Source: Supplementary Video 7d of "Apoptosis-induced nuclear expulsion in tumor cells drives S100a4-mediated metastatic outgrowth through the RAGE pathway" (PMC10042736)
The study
The authors treat cultured tumour cells with drugs that induce cell death, film their chromatin, and test what Padi4 (a calcium-dependent enzyme that citrullinates histones) and caspases do in the process.

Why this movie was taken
It is one of four matching movies (7a-d) of 4T1 mouse mammary tumour cells, with or without Padi4 and with or without caspase-3 knockdown. This one is the double condition: Padi4 knockout plus caspase-3 knockdown; which knockdown construct was used is not stated. Cells are serum-starved and treated with navitoclax, a BCL-2 inhibitor used to induce apoptosis. Green is H2B-GFP, which marks chromatin; nothing else is labelled. Single panel. 240 frames; the printed clock runs from 00:00 to 47:48, most likely hours:minutes (about 12 min per frame), though the units are not printed. Scale bar 50 µm.

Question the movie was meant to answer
What happens to the chromatin of navitoclax-treated cells, in shape, size and brightness, when both Padi4 and caspase-3 are removed or reduced?

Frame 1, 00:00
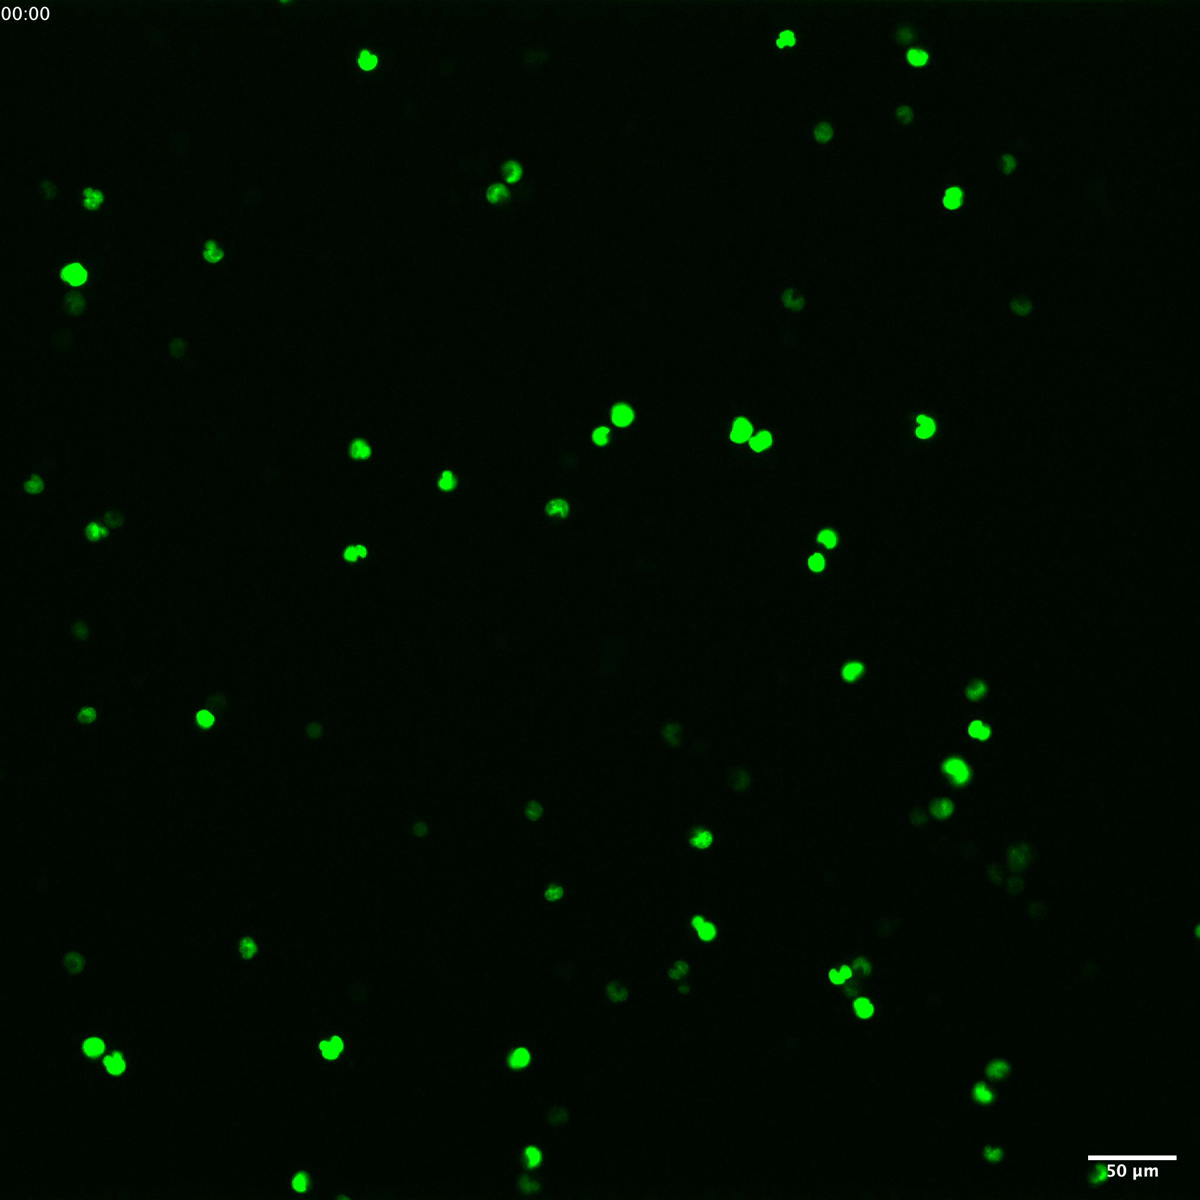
These 4T1 mammary tumour cells carry GFP-tagged histone H2B in their nucleosomes, so the label reports where chromatin is and how densely it is packed; membranes, cytoplasm and caspase activity are unseen. Normally BCL-2 family proteins restrain BAX and BAK at the mitochondria. Navitoclax blocks BCL-2, BCL-XL and BCL-w, which lets cytochrome c escape and caspase-9 activate caspases-3 and -7. In other apoptotic cells, caspase-3 releases the DNase CAD and helps drive chromatin condensation and nuclear break-up. Padi4, when calcium rises, converts histone arginines to citrulline, removing positive charge and loosening chromatin. With Padi4 absent and caspase-3 reduced, the movie asks whether chromatin can still condense, fragment or expand; residual caspase-3 and caspase-7 may still act.

At the start, most cells hold one compact nucleus, roughly 10–15 µm across, scattered singly or in pairs. Many nuclei are notched or lobed, and the dimmer ones show uneven internal texture, so chromatin is still confined within discrete nuclei. The lobing could reflect rounded, poorly spread cells or early stress; one frame cannot decide. Brightness varies widely between cells, probably through reporter expression and focal depth, and the brightest nuclei look saturated, so intensity alone does not yet indicate condensation.

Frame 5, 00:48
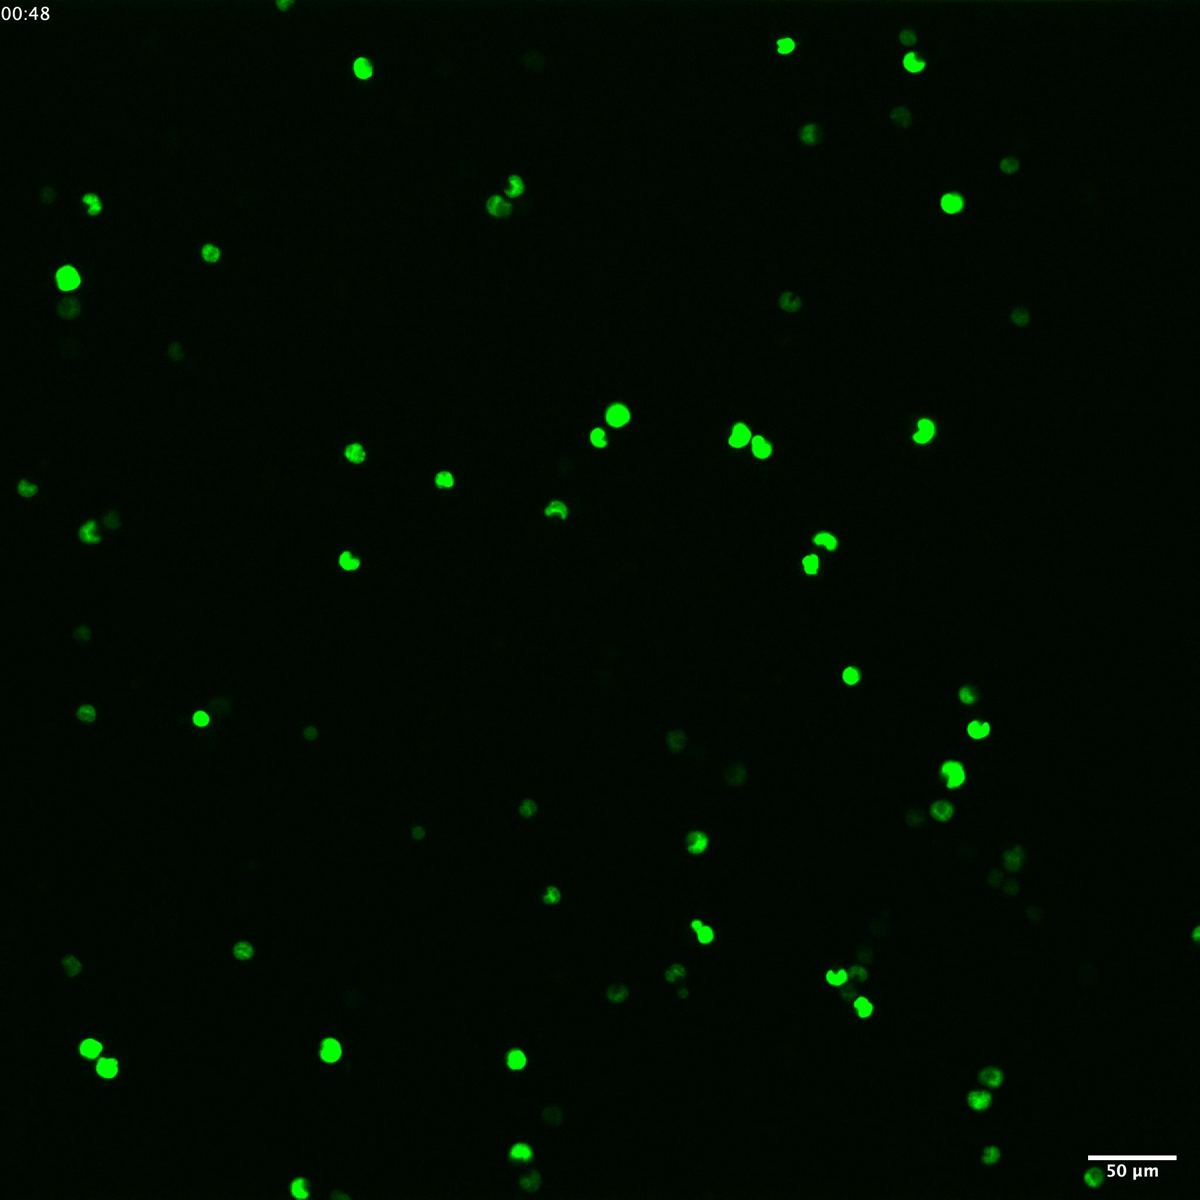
Most cells are still in a pre-collapse phase: their nuclei flex, turn and change outline, but the chromatin stays in one body per cell, with no break-up, spreading or loss of H2B-GFP. Several lobed nuclei become simpler. A nearly two-part nucleus draws into a single notched body, a three-lobed one rounds up, and others settle into kidney or crescent shapes. Apoptotic fragments would not be expected to rejoin like this, so the starting lobes were probably folds of intact, pliable nuclei, which weakens the early-stress reading.

In rounded, poorly spread cells, the cytoskeleton and centrosome region can indent the nucleus, and that probably shapes these notches. Rotation of loosely attached cells would also change the outline seen, and the two cannot be separated here.

A few nuclei behave differently and keep exactly the same outline throughout, including a crescent, one with a persistent knob and a few small round ones. Those cells may already be inert or dead, though 48 minutes is short. Navitoclax may be acting at mitochondria, which this label cannot show; it is too early to credit the loss of Padi4 or caspase-3.

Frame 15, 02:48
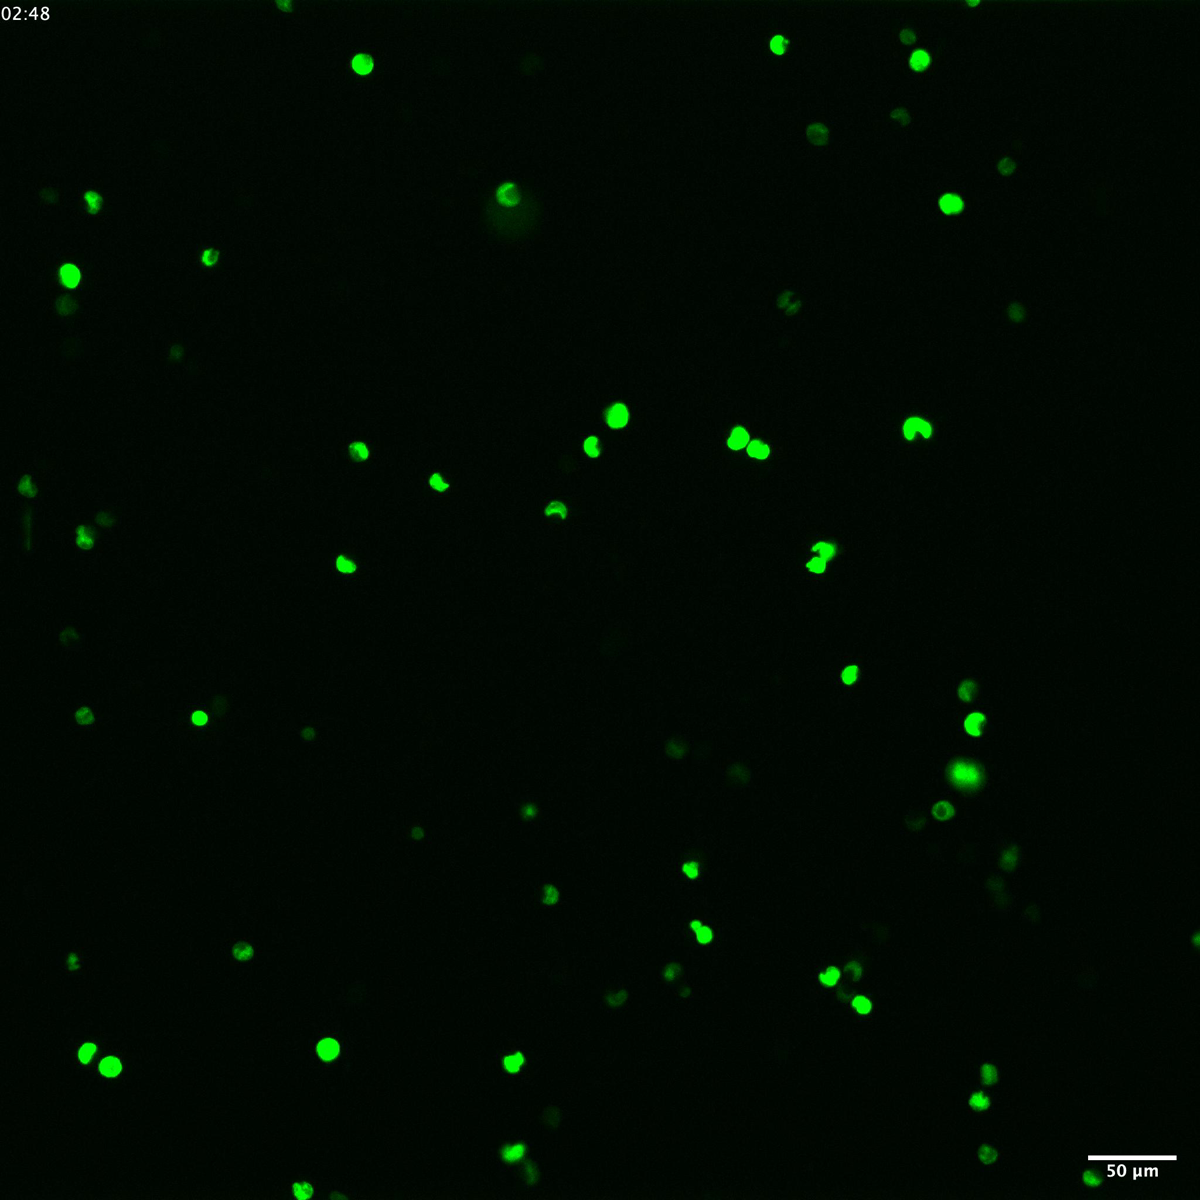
Most cells keep flexible, intact nuclei, but two show the first lasting-looking chromatin changes. In the right-hand chain, a large notched nucleus changes within 12 minutes, at 02:36, into a two-lobed core inside a soft halo about 25 µm across, then holds that shape to 02:48. Its neighbours stay sharp, so the whole field has not lost focus. Loss of nuclear or plasma-membrane integrity with loosened outer chromatin would look like this, but so would this one cell lifting.

Elsewhere, a notched nucleus turns granular, then shrinks from about 10 to 8.5 µm into a dense, irregular body, probably apoptotic condensation; entry into mitosis is less likely but not excluded. It could use residual caspase-3 or caspase-7.

In one touching pair, a nucleus becomes a faint, featureless cloud roughly 30 µm across from 02:24. The cloud shifts around its sharp neighbour between frames, as a loosely attached cell rolling out of focus would; chromatin spilled from a burst nucleus would more likely stay put. A straight, faint strand about 25 µm long appears by 02:36 touching no nucleus, so a settled fibre is likelier than released chromatin.

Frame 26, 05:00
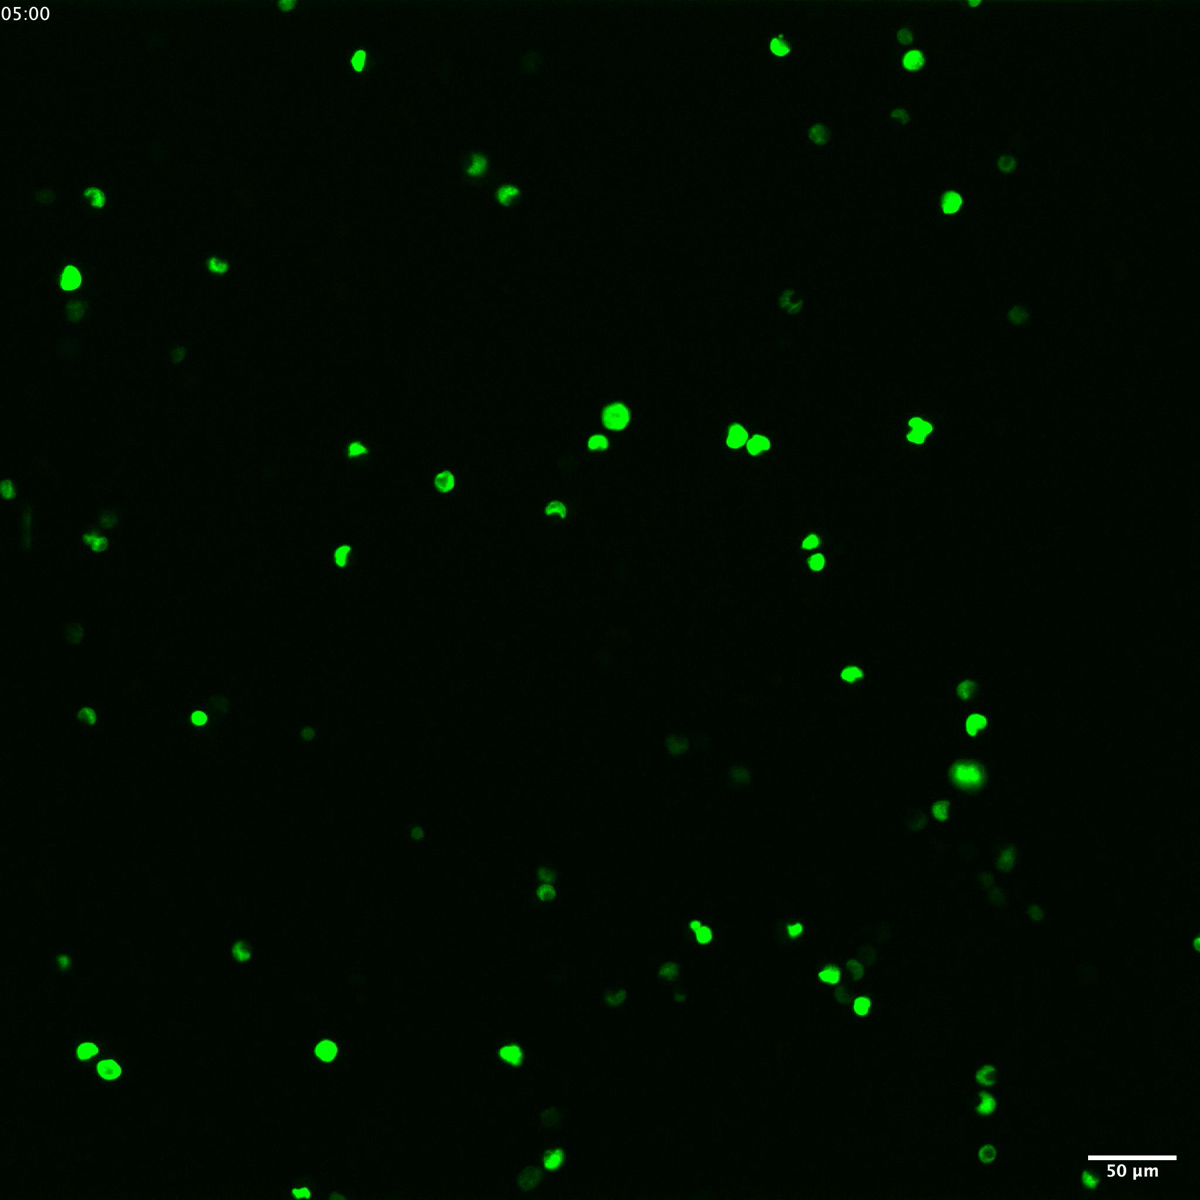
The cells are still mostly alive and mobile, with chromatin held in intact nuclei. The faint 30 µm cloud was not released chromatin: it shifts beside its neighbour and by 03:36 is a compact nucleus again, now sharply notched. Burst chromatin would not be expected to gather itself up that way, so the cell had probably lifted out of focus. Another nucleus blurs and sharpens within about 24 minutes, which fits the same explanation.

The haloed nucleus in the right-hand chain behaves differently. It neither sharpens nor shifts, and its two-lobed core keeps one outline while the cells around it turn. Loss of movement together with the lasting halo suggests a cell that died as its chromatin softened, though a fixed lift above focus is not excluded.

The nucleus that condensed by 02:48 stays small and dense, about 8 µm, yet travels roughly 68 µm, so its cell still crawls or drifts with condensed chromatin. Other nuclei keep remodelling: one crescent rounds up, then becomes multilobed. One large round nucleus widens slightly, from about 13.5 to 15 µm, perhaps early swelling. No nucleus clearly fragments.

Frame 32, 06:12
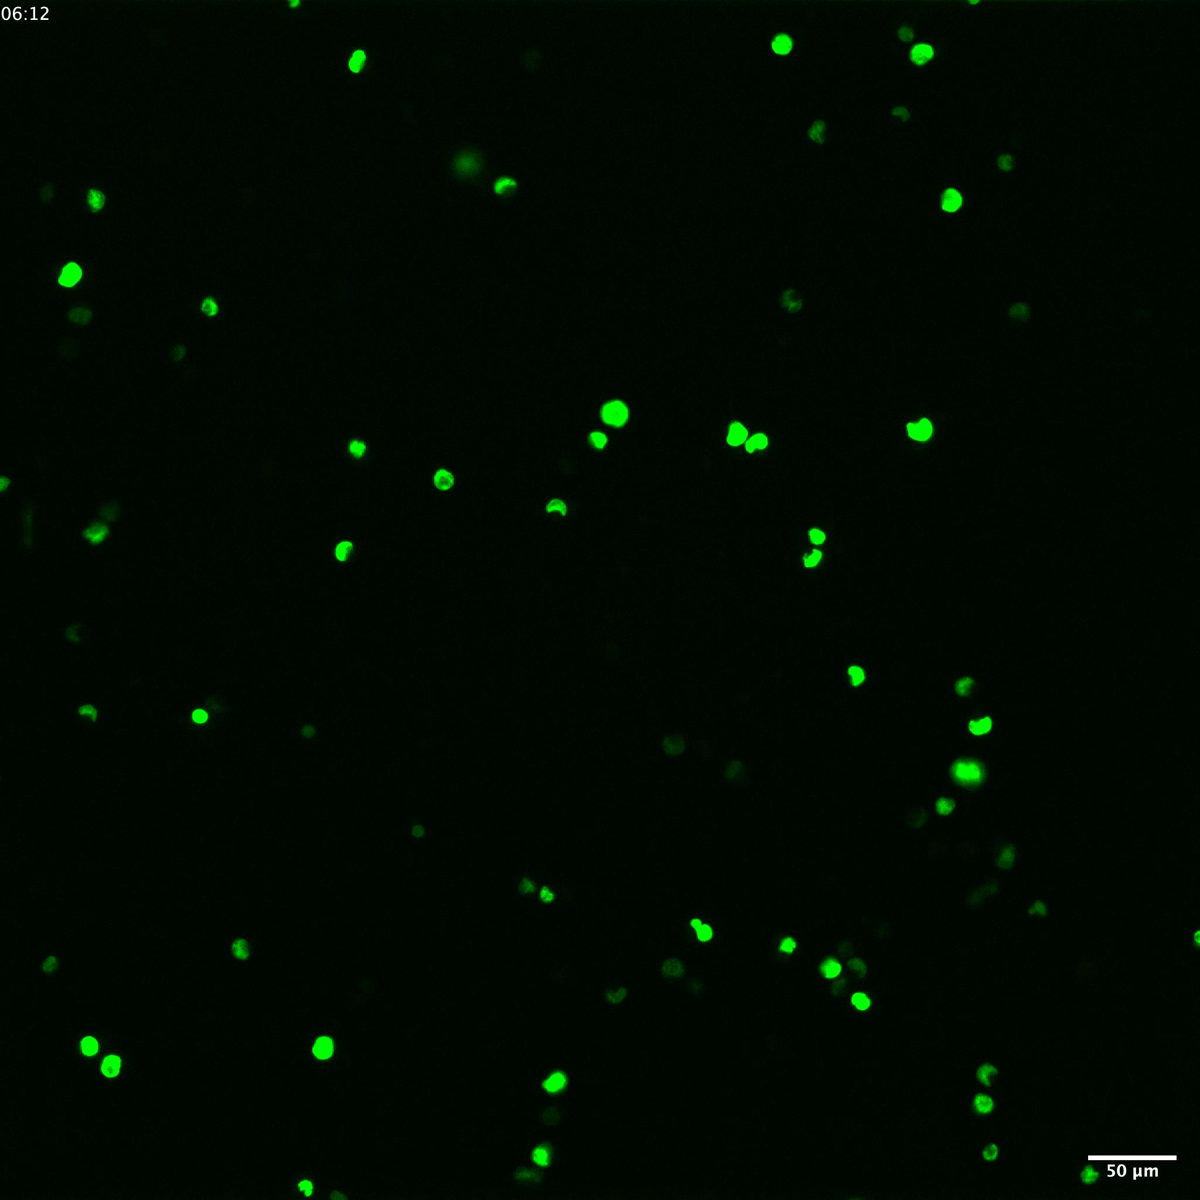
Most cells remain before any collapse: they deform their nuclei and some travel, yet chromatin stays whole in nearly every cell. One four-lobed nucleus draws into a single notched body within about 24 minutes, and another irregular nucleus becomes a smooth disc. This again fits soft, folded nuclei being reshaped or turned rather than apoptotic fragmentation.

Two cells shift roughly 23–30 µm, mostly in short bursts while their neighbours hardly move, so weak attachment or crawling is likelier than stage drift. A small, dense nucleus repeatedly stretches and rounds up again, so condensed chromatin does not yet mean an inert cell here.

One nucleus dims and blurs beside a sharp neighbour, then begins to tighten by 06:12, most likely by leaving the focal plane. The large round nucleus stays near 15 µm. The haloed nucleus keeps the same outline and position it took at 02:36, and the knobbed nucleus has not changed at all since the start; both may belong to dead cells. Navitoclax has produced only these isolated changes, and no break-up, so the double loss cannot yet be judged.

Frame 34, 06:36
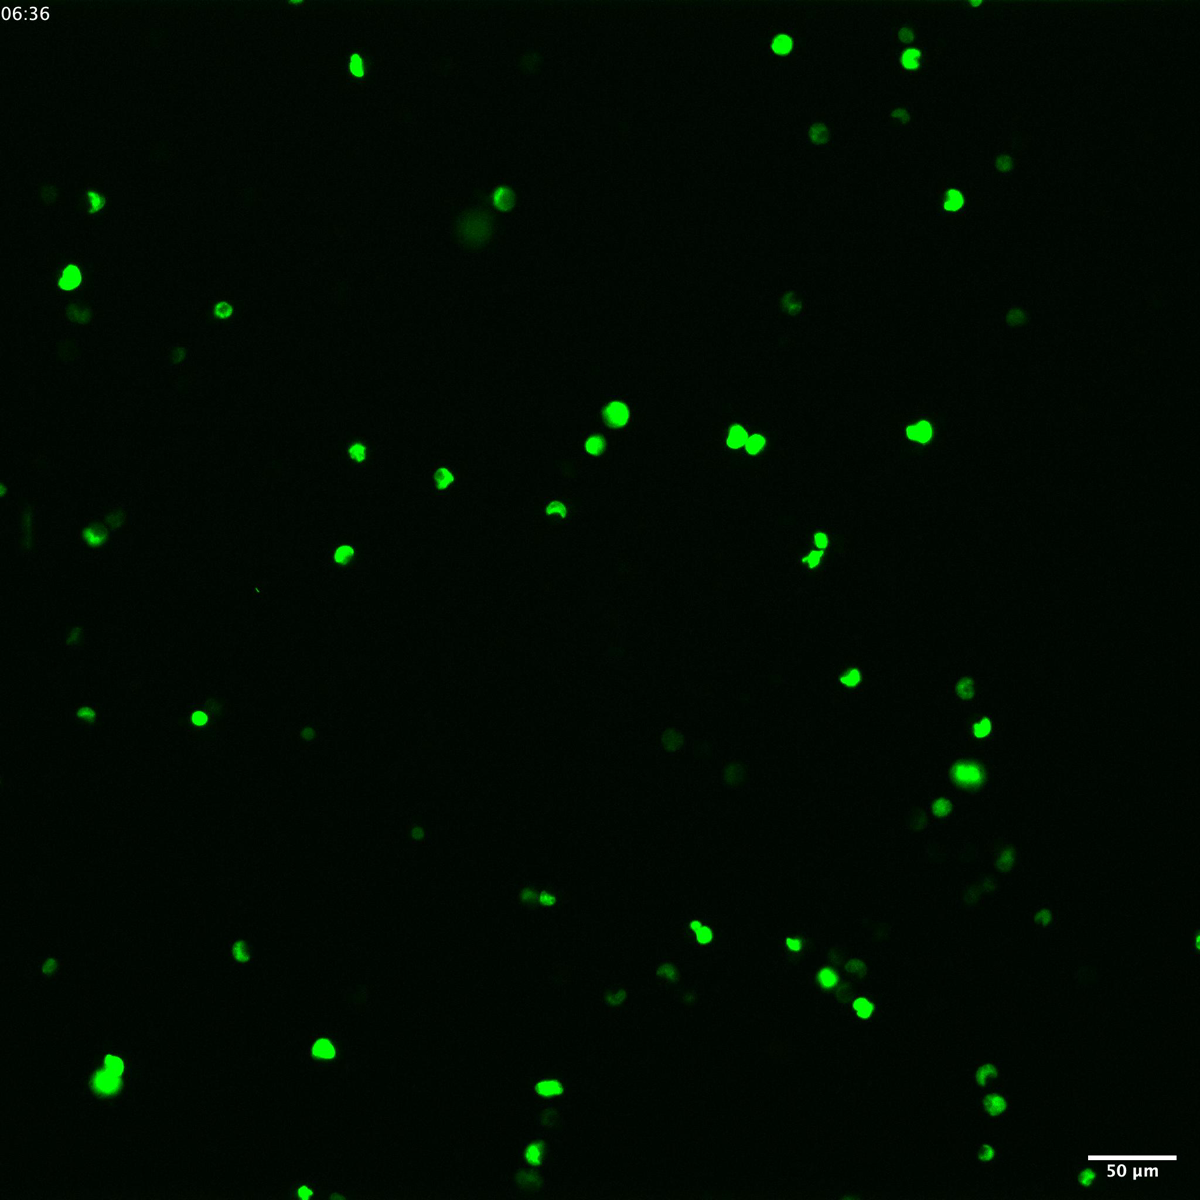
The cells are still mobile with pliable nuclei, and the most striking change is one bright nucleus that blurs and appears to widen from about 10 to 17 µm within 12 minutes. It also swings from one side of its touching neighbour to the other, so its cell has probably rolled or climbed out of focus; true swelling remains possible, and its return to a sharp outline would settle this. The neighbour stays compact and becomes more notched.

The earlier dim, blurred nucleus does not keep tightening as I suggested at 06:12: it spreads to a fainter disc and travels about 35 µm past its neighbour. A whole cell that is loosely attached or floating explains that better than chromatin release.

Elsewhere, a two-lobed nucleus becomes smoother while another turns jagged, which alone is not fragmentation. The knobbed and haloed nuclei barely change. Navitoclax still shows no clear chromatin endpoint here.

